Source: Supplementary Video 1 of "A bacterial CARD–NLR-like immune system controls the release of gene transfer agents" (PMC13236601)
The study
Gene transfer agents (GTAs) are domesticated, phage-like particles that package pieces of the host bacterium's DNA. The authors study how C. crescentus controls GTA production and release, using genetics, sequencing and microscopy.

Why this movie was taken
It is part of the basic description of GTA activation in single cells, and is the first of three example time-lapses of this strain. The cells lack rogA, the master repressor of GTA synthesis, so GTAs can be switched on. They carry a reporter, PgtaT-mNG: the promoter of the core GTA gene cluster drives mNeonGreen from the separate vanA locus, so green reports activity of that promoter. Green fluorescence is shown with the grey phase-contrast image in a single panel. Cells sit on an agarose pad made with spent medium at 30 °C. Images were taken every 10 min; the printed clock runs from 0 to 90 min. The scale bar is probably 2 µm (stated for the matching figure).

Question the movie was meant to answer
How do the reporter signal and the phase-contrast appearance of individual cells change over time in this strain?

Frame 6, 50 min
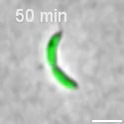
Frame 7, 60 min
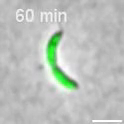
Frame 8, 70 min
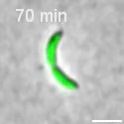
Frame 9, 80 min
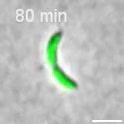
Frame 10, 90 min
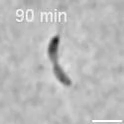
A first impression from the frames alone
The cell contracts before it empties, while keeping its whole reporter pool. Seen: after lengthening in every earlier interval, the cell shortens by about 4% and covers about 6% less area at 80 min. It darkens slightly and its reporter becomes more concentrated, with no clear loss of total signal. Inference: water or turgor is lost before large molecules can pass, which would fit small-solute leakage, loss of membrane energy or a change in wall tension upstream of the final breach. Reporter-positive cells without lypABC reportedly contract too and stay dense, so this may be a separate earlier step. The change is only a few pixels and some reporter pixels are at the display limit.

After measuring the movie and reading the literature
Doomed cells shorten before losing their contents
In all seven cells filmed, bacteria making gene transfer agents elongate and then shorten while still holding their fluorescent protein; the three lacking the lysis genes shorten abruptly and then stay dense for hours instead of emptying.

What cannot be settled first: no turgor, voltage, ATP or membrane signal was recorded, frames are 10 min apart, and no non-producing or unlit control was filmed. The cause below is therefore inferred.

Caulobacter cells that have switched on gene transfer agents keep elongating while their reporter brightens, then empty into ghosts. In Video 1 the cell is about 4% shorter at 80 than at 70 min, after seven intervals of growth. The length drop survives comparison with the frame before (about 2.6-2.9%), but most of the area drop does not, because the 70-min frame is slightly blurred and large. A stricter threshold shows no change in the half-cell it detects. Reporter total is flat within clipping; darkening is not established.

Video 1 alone would be weak. The other movies carry the case: all seven cells shorten while still green. Three ΔrogA cells do so by only 3-5%, and two of those are sensitive to threshold or focus. The fourth, in Video 3, loses 9% with no saturated pixels and a rising reporter, and is empty ten minutes later. Neighbours contract at different times in both two-cell fields, which argues against drying.

The three cells lacking LypABC are the most informative. Each loses 8-12% of its length in one interval, stops growing for good in the frames measured, and stays dark, with slowly fading reporter. So the contraction does not need LypABC. In Video 4 propidium iodide appears only about 440 minutes later; in Video 5 the figure shows faint dye signal much earlier, so long dye exclusion is clear in one cell only. Slow leakage of reporter afterwards is not excluded.

The likeliest reading is partial turgor or solute loss near physiological death: both poles move in and outline follows cytoplasm, as if a stretched wall relaxed. LypABC would then open the cell. That the small ΔrogA shortening is the mutants' step is probable, about 0.7, not shown.

The paper already reports pole contraction in both strains, without size or a two-step sequence in the passages read, and for ΔrogA it lists reporter loss first. The movies show shortening before that loss in four of four cells and more around it. Fig. 1e omits the 70-min frame. Fig. 3's image and the Supplementary Information were not opened.

Stepwise shrinkage with growth arrest is known in E. coli under LL-37 and ascribed to osmolyte loss. This is a new case of a known kind. What remains new is the order and size. Fast imaging with voltage and membrane labels beside non-producing cells would decide it.

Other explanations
1. Focus, threshold, green bleed or registration artefact: 0.02 for the 4 strong cells, 0.15-0.2 for V1, V2 and V3 top individually. For: 2-3 px, 0.5-threshold results above, focus drift in V3. Against: fixed 0.3, relative 0.4 and green-only outlines agree in direction; mutants lose 5-7.5 px with steady focus and halo.
2. Pad drying or osmotic shift: 0.02. Against: in 2 of 2 two-cell fields the neighbours contract at different times (V3 80 vs 90 min; V5 60 vs 100 min). No non-expressing neighbour to check.
3. In ΔrogA, early stage of the LypABC lesion caught mid-way: 0.2. For: 10-min sampling, smaller size than in mutants. Against: contraction also occurs in 3 of 3 cells without LypABC.
4. Wall remodelling without turgor loss: 0.15. For: only the outline is seen. Against: abruptness and both poles moving.
5. Plasmolysis inside an unchanged wall: 0.08. Against: phase outline and stalk junction move.
6. Tilt, bending or division at the constriction: 0.03. Against: unconstricted cells shorten too.
7. Phototoxic death instead of GTA action: 0.1-0.15. Not tested: no unlit or non-producing control.

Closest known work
PMC13236601 (source, opened): same cells; reports pole contraction with and without LypABC. Differs: gives mNG loss first in ΔrogA, no measurements.
PMC5509375 (LL-37 on E. coli, passages opened), nearest outside paper: growth halts, moderate shrinkage with outer-membrane permeabilization and additional shrinkage with inner-membrane permeabilization, 'presumably due to loss of osmolytes'. Differs: external peptide; dye entry within minutes.
PMC10865782 (lambda holin, passages opened): proton motive force lost ~19 s before lysis; no pre-lysis shortening of normal infections in passages read.
PMC3869158 (mechanosensitive-channel mutants, passages opened): some cells lose GFP but stay phase-dark, like V2 at 120 min; cause is hypo-osmotic shock.
PMC9632790 (Caulobacter GTA 2022, passages opened): lysis and PI staining; no contraction in passages read.
PMC3423380 (Rhodobacter GTA, word search only, no match).
Left as new: the measured order (shortening before reporter loss in ΔrogA) and size of the contraction, and its one-interval coincidence with permanent growth arrest in the mutants.

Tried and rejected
The 0.5 fixed threshold split V1 at its constriction and was not used for whole-cell length; its contrary results for V1, V2 and V3 top are reported above. The first relative-threshold script failed on a print error and was rerun. 'Darkens' in V1 rejected as too small; the V1 area drop kept only as partly secure because frame 8 is a high reference. Summed green in V1 is clipped, so V3 bottom was used. Ghost shortening (12-19% below peak) is not treated as exact because contrast falls. Searches on shrinkage, holins and CARD-NLR death gave nothing closer than LL-37.

